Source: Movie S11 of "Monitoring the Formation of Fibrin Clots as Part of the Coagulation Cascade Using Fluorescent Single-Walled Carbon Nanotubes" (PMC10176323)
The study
The authors coat single-walled carbon nanotubes with DPPE–PEG, a coating that binds the blood protein fibrinogen, and test them as near-infrared fluorescent probes of clotting. The enzyme thrombin converts fibrinogen to fibrin, which can polymerise. There are no cells.

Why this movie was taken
It is one of a series in 10% fetal bovine serum with different fibrinogen and thrombin concentrations. Here fibrinogen is 0.2 mg/mL and thrombin 0.13 µg/mL, the lowest thrombin dose of three. A 20 µL droplet of nanotubes (1 mg/L) and fibrinogen sits on a microscope slide; 10 µL of thrombin is added a few seconds into filming (exact time not stated). Single greyscale panel: near-infrared emission above 900 nm from the nanotubes, excited at 730 nm, 100× objective. Fibrin itself is not labelled. Frames every 200 ms (150 ms exposure), about 10 min; printed clock in seconds. Scale bar 10 µm.

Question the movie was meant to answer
How do the nanotubes move before and after this dose of thrombin, and does their movement change over time?

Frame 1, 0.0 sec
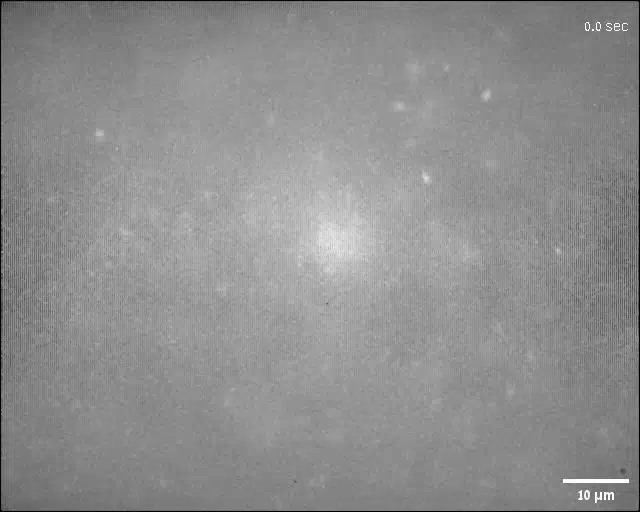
Fibrinogen is a soluble, elongated plasma protein made of paired Aα, Bβ and γ chains. Thrombin clips short fibrinopeptides from its central region, exposing knobs that fit into holes at the ends of neighbouring molecules; the resulting fibrin monomers assemble into half-staggered protofibrils, which bundle into fibres and branch into a gel. Here the nanotubes act as reporters: their DPPE–PEG coating binds fibrinogen, so a growing fibrin mesh should capture or cage them and slow their Brownian motion. With a low thrombin dose, cleavage should be slow, and serum may weaken it further, since it can carry antithrombin and other proteins that compete for thrombin or for the nanotube surface. The experiment asks whether enough fibrin still forms to restrain the probes.

At 0.0 s thrombin has presumably not been added, so fibrinogen should be uncleaved and the droplet still liquid. The nanotubes appear as a few compact spots, single tubes or small clusters near the focal plane, among fainter blurred ones at other depths, consistent with probes dispersed through the fluid. They outline no fibres or large aggregates, but unlabelled fibrin would be invisible, and one still frame cannot show whether they are diffusing freely or already stuck to the glass.

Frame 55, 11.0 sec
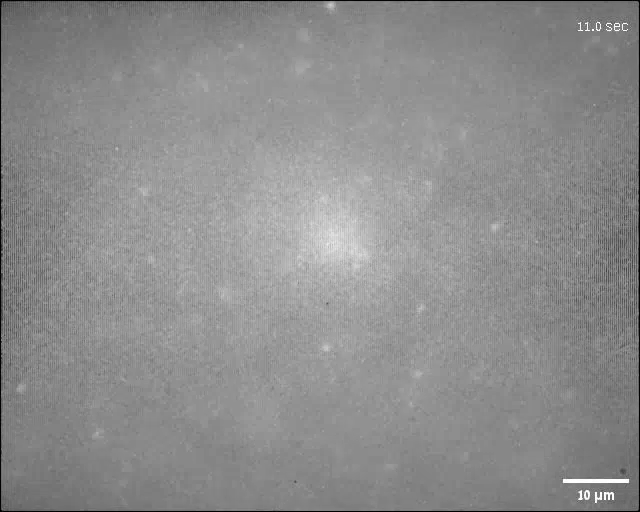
The nanotubes are moving freely, so the droplet is still liquid on the scale of these probes. None of the in-focus spots from 0.0 s keeps its place: over successive intervals of about two seconds the pattern is replaced, with probes coming into focus and others blurring or disappearing as they change depth or leave the field. This settles the earlier doubt: the visible nanotubes are not stuck to the glass. Such turnover fits Brownian diffusion, though slow flow could contribute, since individual tubes cannot be matched confidently across these gaps.

Thrombin may have been added by now, but no sudden sweep or loss of focus marks its arrival. If it is present, it must still mix in and cleave fibrinopeptides before protofibrils can lengthen and bundle, and at this dose that probably takes longer than seconds. Early oligomers could already exist unseen, because they would be too small to cage a nanotube. The interval therefore serves as a mobile baseline for any later slowing.

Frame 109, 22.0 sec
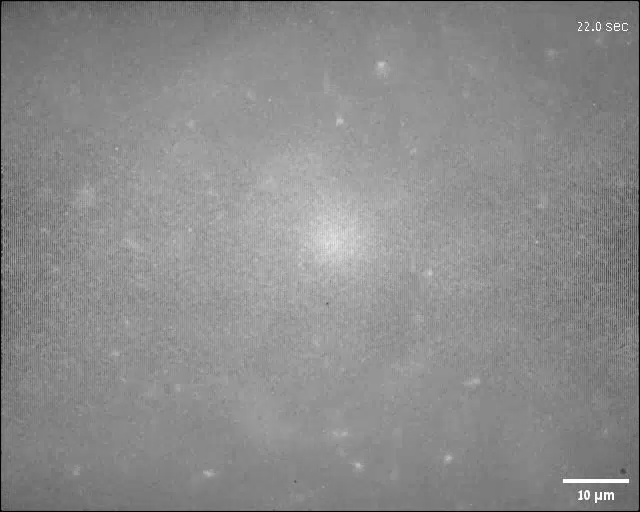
The nanotubes still diffuse as if in a liquid, so no fibrin mesh tight enough to hold them has formed around this focal plane. Most probes in focus at 11.0 s have been replaced by 22.0 s. Across the whole field since the start, probes re-found one second later have spread as if diffusing at roughly 2–3 µm²/s, or about 3 µm in a second. That estimate is loose, because many tubes are in view for only a short baseline, but it is far from caged. A few pinpoint specks never move at all, but they look like camera defects, not captured nanotubes.

Nothing in the fluid or the diffuse emission marks thrombin's arrival, so this is probably still uncleaved fibrinogen and the motion serves as the baseline. Once thrombin is present, a lag is expected: fibrinopeptide A must be released and protofibrils must lengthen before they bundle and span the fluid. With purified fibrinogen and 1 nM thrombin, clotting times of several minutes have been reported (PMC9477365), so even after addition the probes could stay mobile for some time.

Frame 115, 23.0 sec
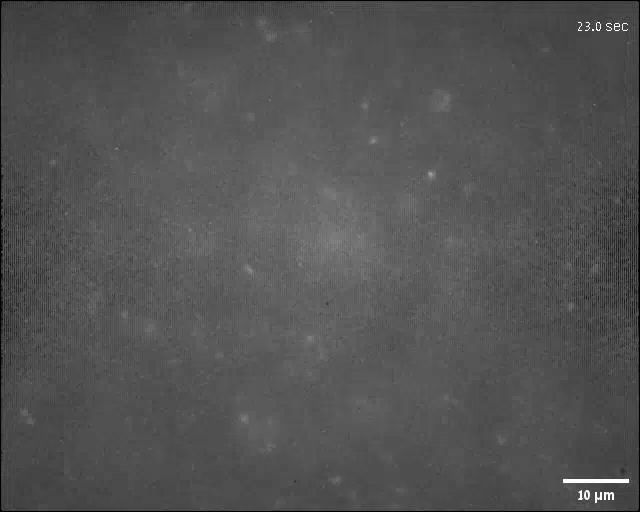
The nanotubes remain mobile in liquid, but the droplet has just been disturbed, most likely by the thrombin addition itself. The diffuse near-infrared background falls by about 40% across the whole field within one second, the central haze shrinking by half along with the rest. Other droplets in the same study dim just as abruptly at almost the same clock time, which fits a shared handling step. Clotting is an unlikely cause: fibrin assembly would not dim a field this fast and evenly, and captured probes should be held in place.

The sharp probes are neither fewer nor dimmer than before, so the excitation and display have not simply been turned down. Adding 10 µL to 20 µL would dilute the nanotubes by about a third, which alone does not account for a larger background loss with unchanged probe numbers here. A changed droplet height, incomplete mixing or a loss of stray light could contribute.

Nearly all the in-focus probes have shifted or been replaced since 22.0 s, so diffusion, perhaps with mixing flow, still carries them. Most remain compact rather than streaked, arguing against very fast flow during this exposure. If thrombin has arrived, the lag before gelation is only starting now.

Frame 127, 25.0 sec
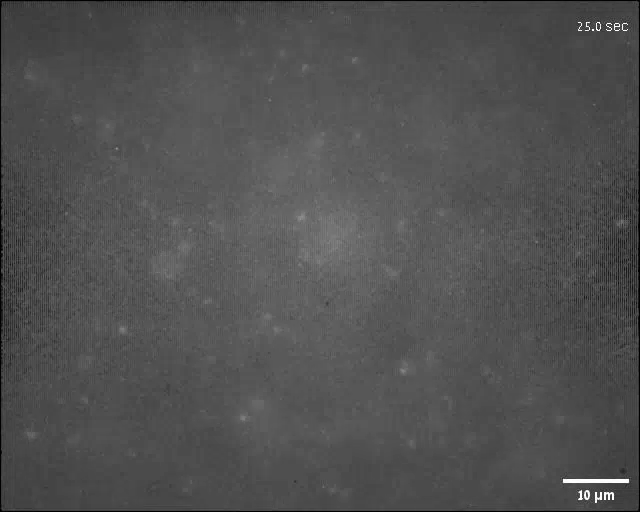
The nanotubes are still diffusing in liquid, with no sign yet that fibrin holds them. Most in-focus probes are replaced between 23.0 and 25.0 s. One bright spot in the lower part of the droplet view occupies nearly the same place at both times, but no sharp spot sits there at 24.0 s, so it is probably a chance return or a different tube, not one anchored by fibrin. A few plausible matches a second apart have moved roughly 2–3 µm in differing directions, which favours Brownian motion over a strong common flow, though identities remain uncertain.

The diffuse emission stays at the lower level reached at 23.0 s and drifts slightly further down, so this was not a momentary shadow. The sharp probes stay as bright and as numerous as before, which argues against weaker excitation or a rescaled display and leaves the thrombin drop, acting on the droplet's depth, contents or stray light, as the likeliest cause. If thrombin has just arrived, fibrinopeptide release and early protofibril growth could be starting without yet building a mesh able to cage the probes.

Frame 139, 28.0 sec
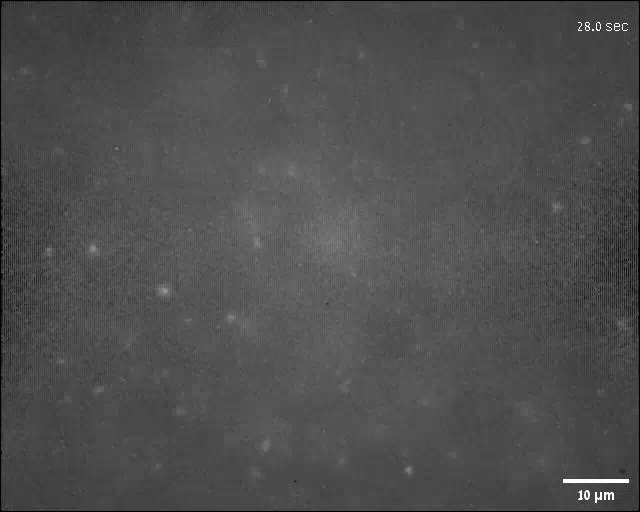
The nanotubes still diffuse through liquid, and fibrin does not yet visibly restrain them. Most sharp probes at 25.0 s are gone by 28.0 s. One possible exception, left of centre, is a blurred patch at 25.0 s, a brighter spot at 26.0 s, faint at 27.0 s and sharp again at 28.0 s. If this is one nanotube or small cluster, it moved little at first, then about 2 µm in each of the next two seconds while drifting in and out of focus. Those later steps imply a diffusion coefficient near 1 µm²/s, plausible for a free nanotube in dilute solution, whereas tight caging should hold it to submicron jiggling. The match is tentative.

More probes are sharp at 28.0 s than at 27.0 s, but their numbers fluctuate as tubes change depth, so this is not evidence of capture. If thrombin arrived near 23 s, the fibrin here is probably still monomers or short protofibrils.

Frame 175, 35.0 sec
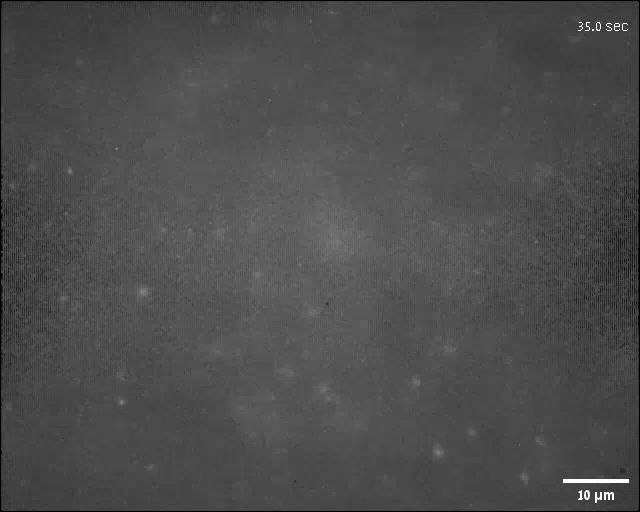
Fibrin still does not hold the nanotubes, and the fluid around them stays liquid to probes of this size. Most of those in focus at 28.0 s have gone by 35.0 s, and others have entered the focal plane. Left of centre, a probe appears within the same region of roughly 6 µm in almost every view from 28.0 to 35.0 s, vanishing near 30.0 s and returning. If it is one nanotube, it steps about 1–3 µm between sightings, reversing direction and moving in and out of focus. That gives a diffusion coefficient near 0.8 µm²/s, similar to my earlier rough estimate, so there is no sign of slowing. Several tubes passing through could look the same.

The reversal argues against steady flow. If thrombin arrived near 23 s, about 12 s of cleavage may have made protofibrils, but any network remains too sparse or too loosely connected to cage these probes. Weak binding between coated tubes and short oligomers would probably also go unnoticed, since it would add little drag.

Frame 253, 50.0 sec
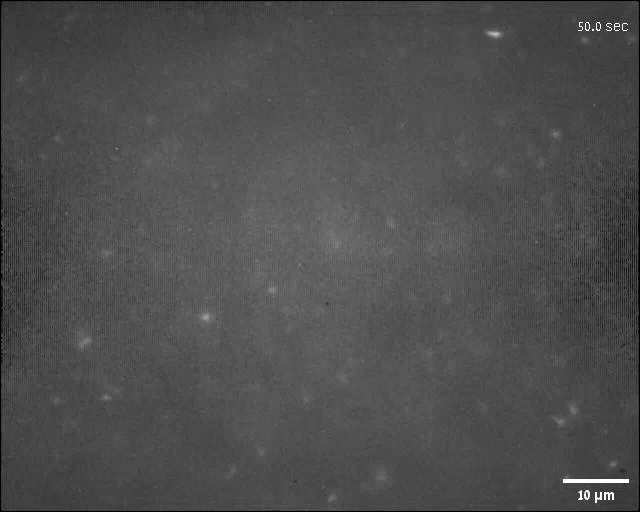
The nanotubes still move through liquid, so about 27 s after the likely thrombin arrival fibrin has not formed a mesh that cages them. Nearly all the sharp probes turn over between views two to three seconds apart, and no spot persists in place from 35.0 to 50.0 s.

One probe left of centre, bright at 48.0 s, may be the spot about 1 µm away at 50.0 s. At the earlier diffusion estimate the typical displacement would be nearly 3 µm, but a free tube would often enough move this little by chance, so it does not show capture. A bright spot about 4 µm away at 43.0 s is absent at 45.0 s, which makes a link to it doubtful.

A few probes look brighter or elongated, such as the paired spot at 48.0 s and the roughly 2–3 µm one near the upper edge at 50.0 s. They could be small clusters bridged by fibrin oligomers, but long tubes, pre-existing bundles, overlapping probes or movement during exposure would look similar.

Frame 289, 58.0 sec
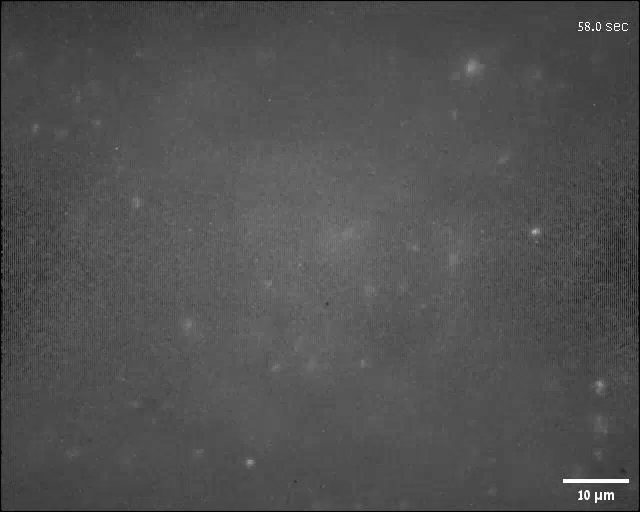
The nanotubes still diffuse as freely as before, so about 35 s after the likely thrombin arrival fibrin shows no sign of caging them. The best evidence is the elongated probe near the upper edge at 50.0 s. A second later it has turned by about a right angle; it then blurs near 53–54 s as it changes depth, and reappears by 56.0 s, again slightly elongated and pointing a different way each second. If it is one particle, it moves about 1–3 µm between sightings, giving a diffusion coefficient near 1 µm²/s, and it tumbles as well as drifts. Rotation this free means that neither its ends nor its middle is tied to a mesh. A rod that keeps its elongated form while turning is more like a long tube or a stiff bundle than tubes loosely strung together by fibrin, though one blurred particle cannot settle that.

Left of centre, a probe occupies almost the same spot at 55.0 and 58.0 s, but nothing sharp lies there at 56.0 s, so this is probably a chance return. Cleavage may be producing monomers or protofibrils, but they do not yet connect tightly enough to restrain the probes.

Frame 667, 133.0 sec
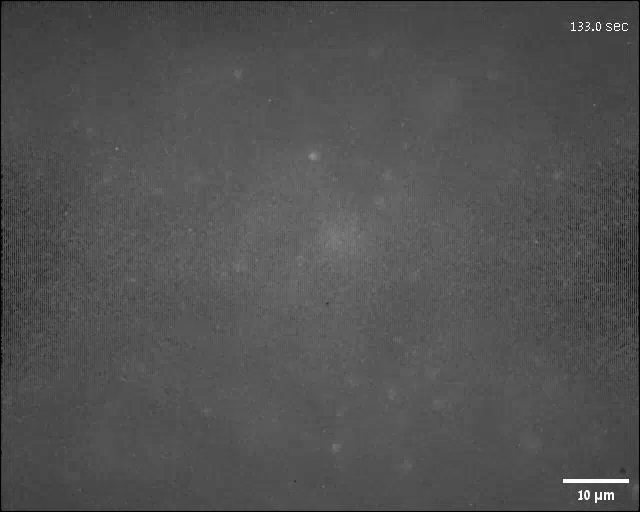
About 110 s after the likely thrombin arrival, fibrin still has not locked the nanotubes in place, but fewer of them now lie in focus. Over 58–133 s the number of sharp probes per view falls steadily to roughly half of what it was at the likely addition, beyond the flicker from one second to the next. Tubes could be sticking to surfaces, joining clusters elsewhere or leaving the focal slab as the droplet changes shape. No large aggregates appear, and the surviving probes are not stationary, so the loss is not evidence of capture here.

The probes that remain move as before. From about 60 to 120 s those re-found one second later spread at about 2.3 µm²/s, within error of the value before the likely addition, and none keeps its place for several seconds. The probe above the centre at 121.0 s fades within two seconds, and its place is then empty until another appears about 2 µm away at 133.0 s, so the two are probably different tubes. A curved, roughly 2 µm probe at 108.0 s is also gone by 121.0 s, and so does not establish fibrin bridging. Slow cleavage, or serum inhibition, may be keeping fibrin short or the network too open.

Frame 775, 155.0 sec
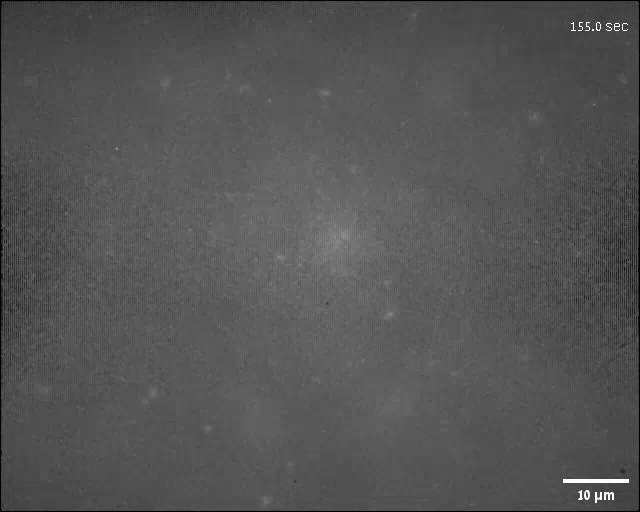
Fibrin still does not hold the nanotubes, so the fluid here remains liquid to these probes about 130 s after the likely thrombin arrival. No sharp probe keeps its place through views only 3–4 s apart, and the one above the centre at 133.0 s is gone by 137.0 s.

One plausible match in the lower half moves about 4–5 µm between 137.0 and 140.0 s. If it is one tube, that suits free diffusion at the 2 µm²/s or so that the whole field shows over single seconds, so there is no slowing large enough to detect. Sharp probes are sparse at 148.0 s and more numerous again at 155.0 s, but this is flicker around a level that is now less than half the starting one. The depletion seen since about a minute into the movie has therefore not reversed, and loss of tubes to surfaces, to other depths or to clusters outside this focal plane remains open.

Thrombin may be making soluble fibrin oligomers, or a mesh too open to cage the tubes. Low enzyme activity in serum may contribute, but unlabelled fibrin cannot distinguish these cases.

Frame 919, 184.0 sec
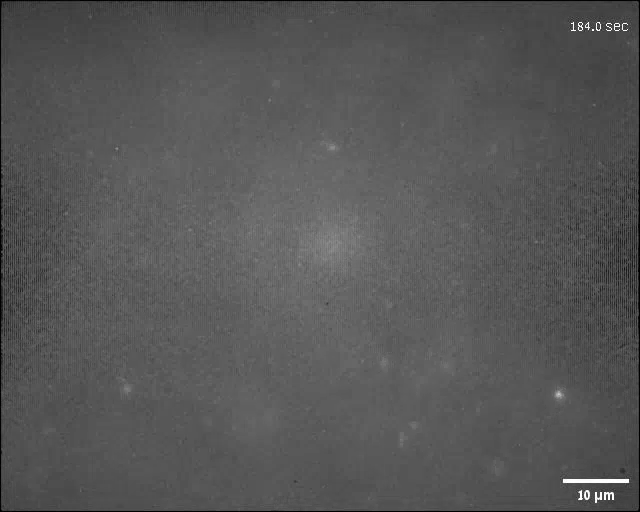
Fibrin still does not cage the nanotubes about 160 s after the likely thrombin arrival: probes keep turning over within a few seconds, and the bright ones can be followed second by second.

Toward the lower right, a bright probe at 162–164 s slides downward and is lost near the edge of the view by 167 s. Another bright probe comes into view by 177 s and is visible in nearly every second to 184 s. Its steps range from about 1 to nearly 6 µm per second and change direction, which implies roughly 3 µm²/s, though so few steps leave a wide error. It dims and sharpens as it changes depth. A tube bound to a connected fibrin network could not roam like this. The spots at 164, 174 and 179 s are therefore probably different tubes, and their short net separation is no measure of slow motion.

Its brightness could reflect a bundle, a bright single tube or sharper focus, so it does not establish fibrin-driven clustering. Soluble oligomers, or a network too open to hold probes, remain possible. Modest slowing would be hard to detect from one track.

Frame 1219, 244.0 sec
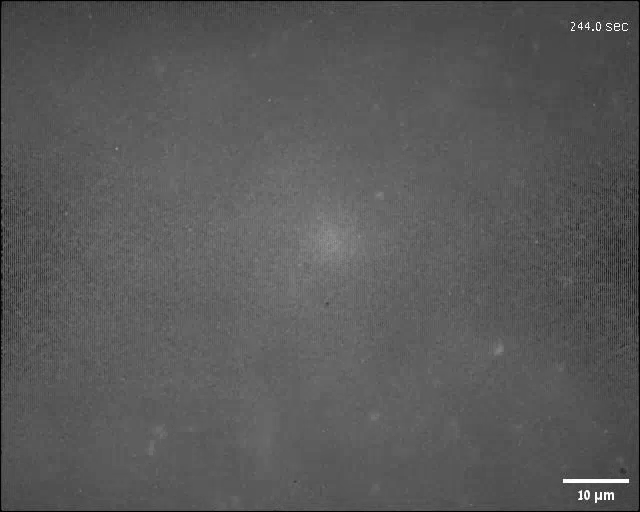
Fibrin still does not hold the nanotubes about 220 s after the likely thrombin arrival. No sharp probe stays in place for several seconds, and the bright one at 184 s has left focus by 194 s, so neither it nor its surroundings had been locked into a clot.

Right of centre, a probe at 224 s moves about 5 µm in two seconds and is lost by 227 s; the spot a few micrometres away at 234 s is probably another tube. The field as a whole shows no slowing: probes spread by roughly 3 µm²/s over one second, part of which may be a weak common drift below 1 µm/s.

Sharp probes recover briefly near 204 s, then become few and mostly dim through 244 s, about a quarter of the number at the likely addition and the lowest level so far. Tubes may be leaving the focal plane, sticking to surfaces or clustering elsewhere, but no large aggregates appear. Thrombin may have made some soluble fibrin, yet not a connected mesh tight enough to cage these probes, perhaps because serum limits its activity.

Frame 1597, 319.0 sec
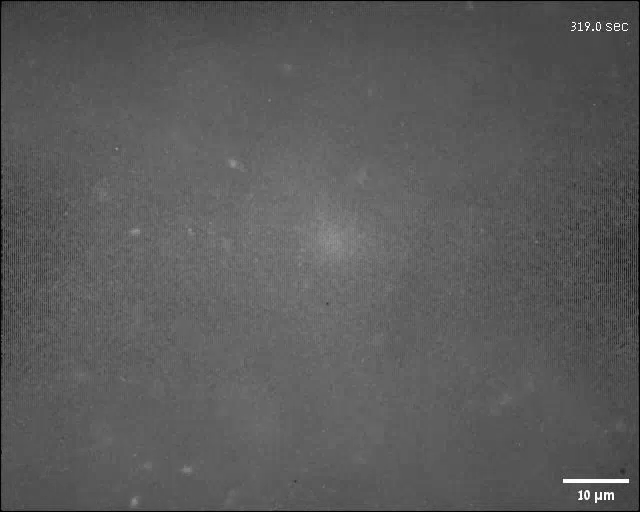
Fibrin still does not hold the nanotubes about five minutes after the likely thrombin arrival. No probe stays put for several seconds, and the bright one at 244 s is not in that place by 256 s.

Two dim probes looked like exceptions when compared 12–13 s apart, but the seconds between do not support them. In the lower half, the place is empty for most of 245–252 s, and a probe about 5 µm away at 254 s precedes the spot seen at 256 s. Near the upper edge, a probe at 281 s is followed by sightings several micrometres apart, then by nothing from 289 s until one appears at 294 s. Across the whole field, matches this far apart in time are barely more common than chance, so they say nothing about restraint.

The low point in probe number eases to about a third of the starting level by 290–319 s, but no further. Probes re-found after one second now spread at about 1.6–2 µm²/s, slightly lower than earlier values but within their scatter. Thrombin may still be making oligomers or an open mesh, with serum possibly limiting it.

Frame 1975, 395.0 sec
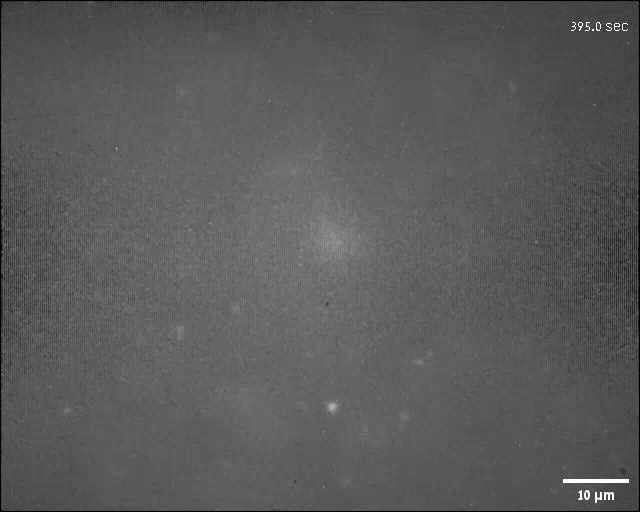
Fibrin still does not hold the nanotubes about six minutes after the likely thrombin arrival. Several sharp probes at 344 s right of centre are gone by 357 s, and the two brightest above the centre at 357 s are gone by 370 s. A very bright probe beside the centre at 376 s moves about 2–3 µm in one second and defocuses by 378 s.

The bright probe in the lower half at 382 s gives the clearest test in the movie, because it stays near focus and can be followed every second to 395 s. It wanders over a region about 9 by 11 µm in steps of roughly 1–4.5 µm, implying about 2 µm²/s, and ends by chance only about 4 µm from where it began. It also looks elongated in some seconds and round in others, as a tumbling tube or stiff bundle would. It is therefore free to move and probably to rotate, not restrained, and its fluid surroundings are still liquid on this scale.

Probe numbers rise to about half their starting level near 340–360 s, then fall back to about a third. Soluble oligomers or an open network remain possible.

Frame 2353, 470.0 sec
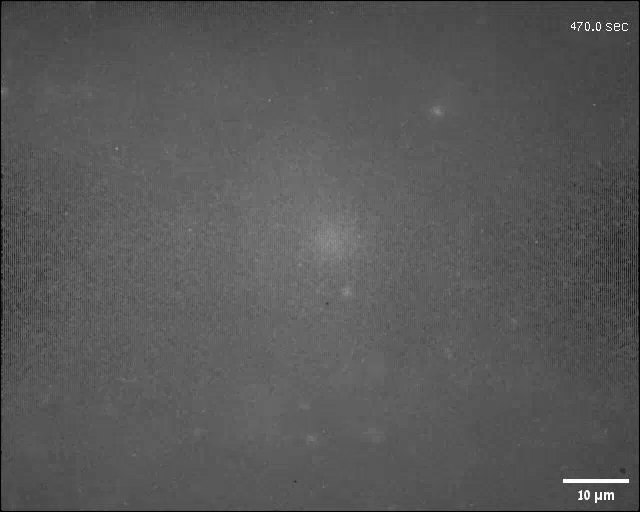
Fibrin still does not hold the nanotubes about seven and a half minutes after the likely thrombin arrival. The bright probe at 395 s keeps wandering, reaching a place nearly 8 µm away by 399 s, and is out of focus a second later.

The broad, bright patch right of centre at 407 s was a compact, brighter spot one second earlier, about 1.6 µm away, and is gone by 408 s. It is therefore a nanotube or small bundle leaving the focal plane, not a fibrin-bridged cluster. Its quick change of depth again shows free movement.

In the lower half, left of centre, spots seen 12–13 s apart from 407 to 433 s can be paired, but chance alone would supply such pairs, so they measure nothing. One-second steps across the field from about 360 to 480 s correspond to about 1.5–2 µm²/s, somewhat below the roughly 2–3 µm²/s of the first minutes. The difference is small and could reflect evaporation, fading drift or added drag from bound oligomers. Sharp probes are scarce at 470 s, as they have been for several minutes. Unlabelled fibrin cannot separate soluble oligomers or an open network from negligible polymerisation.

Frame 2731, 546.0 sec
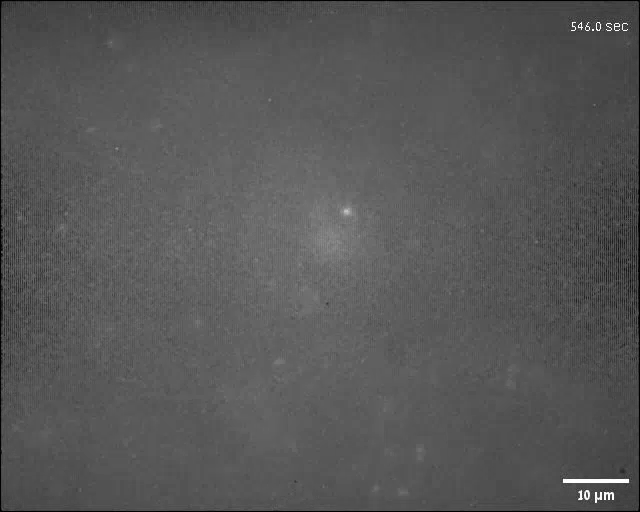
Fibrin still does not hold the nanotubes nearly nine minutes after the likely thrombin arrival. The upper-right probe at 470 s is absent from 471 to 476 s, and the spots that appear nearby later, including the one about 2 µm away at 483 s, cannot be joined to it; there is no hold here.

A bright probe right of centre at 508 s moves about 2.6 µm in one second and is lost by 510 s, so the blurred spot at 533 s and the bright one at 546 s are probably different tubes. The latter may be the probe seen about 3.5 µm away at 540 and 542 s, passing in and out of focus. Across the field, one-second steps now give about 1.6 µm²/s. That is about a third less than in the first two minutes after the likely thrombin arrival, so slight slowing is plausible, but it is nothing like arrest.

At 0.2 mg/mL, roughly a tenth of normal plasma fibrinogen, any network would probably have wide pores. Tubes bound to it should still stop moving, so either little connected fibrin lies here, or serum proteins block their attachment.

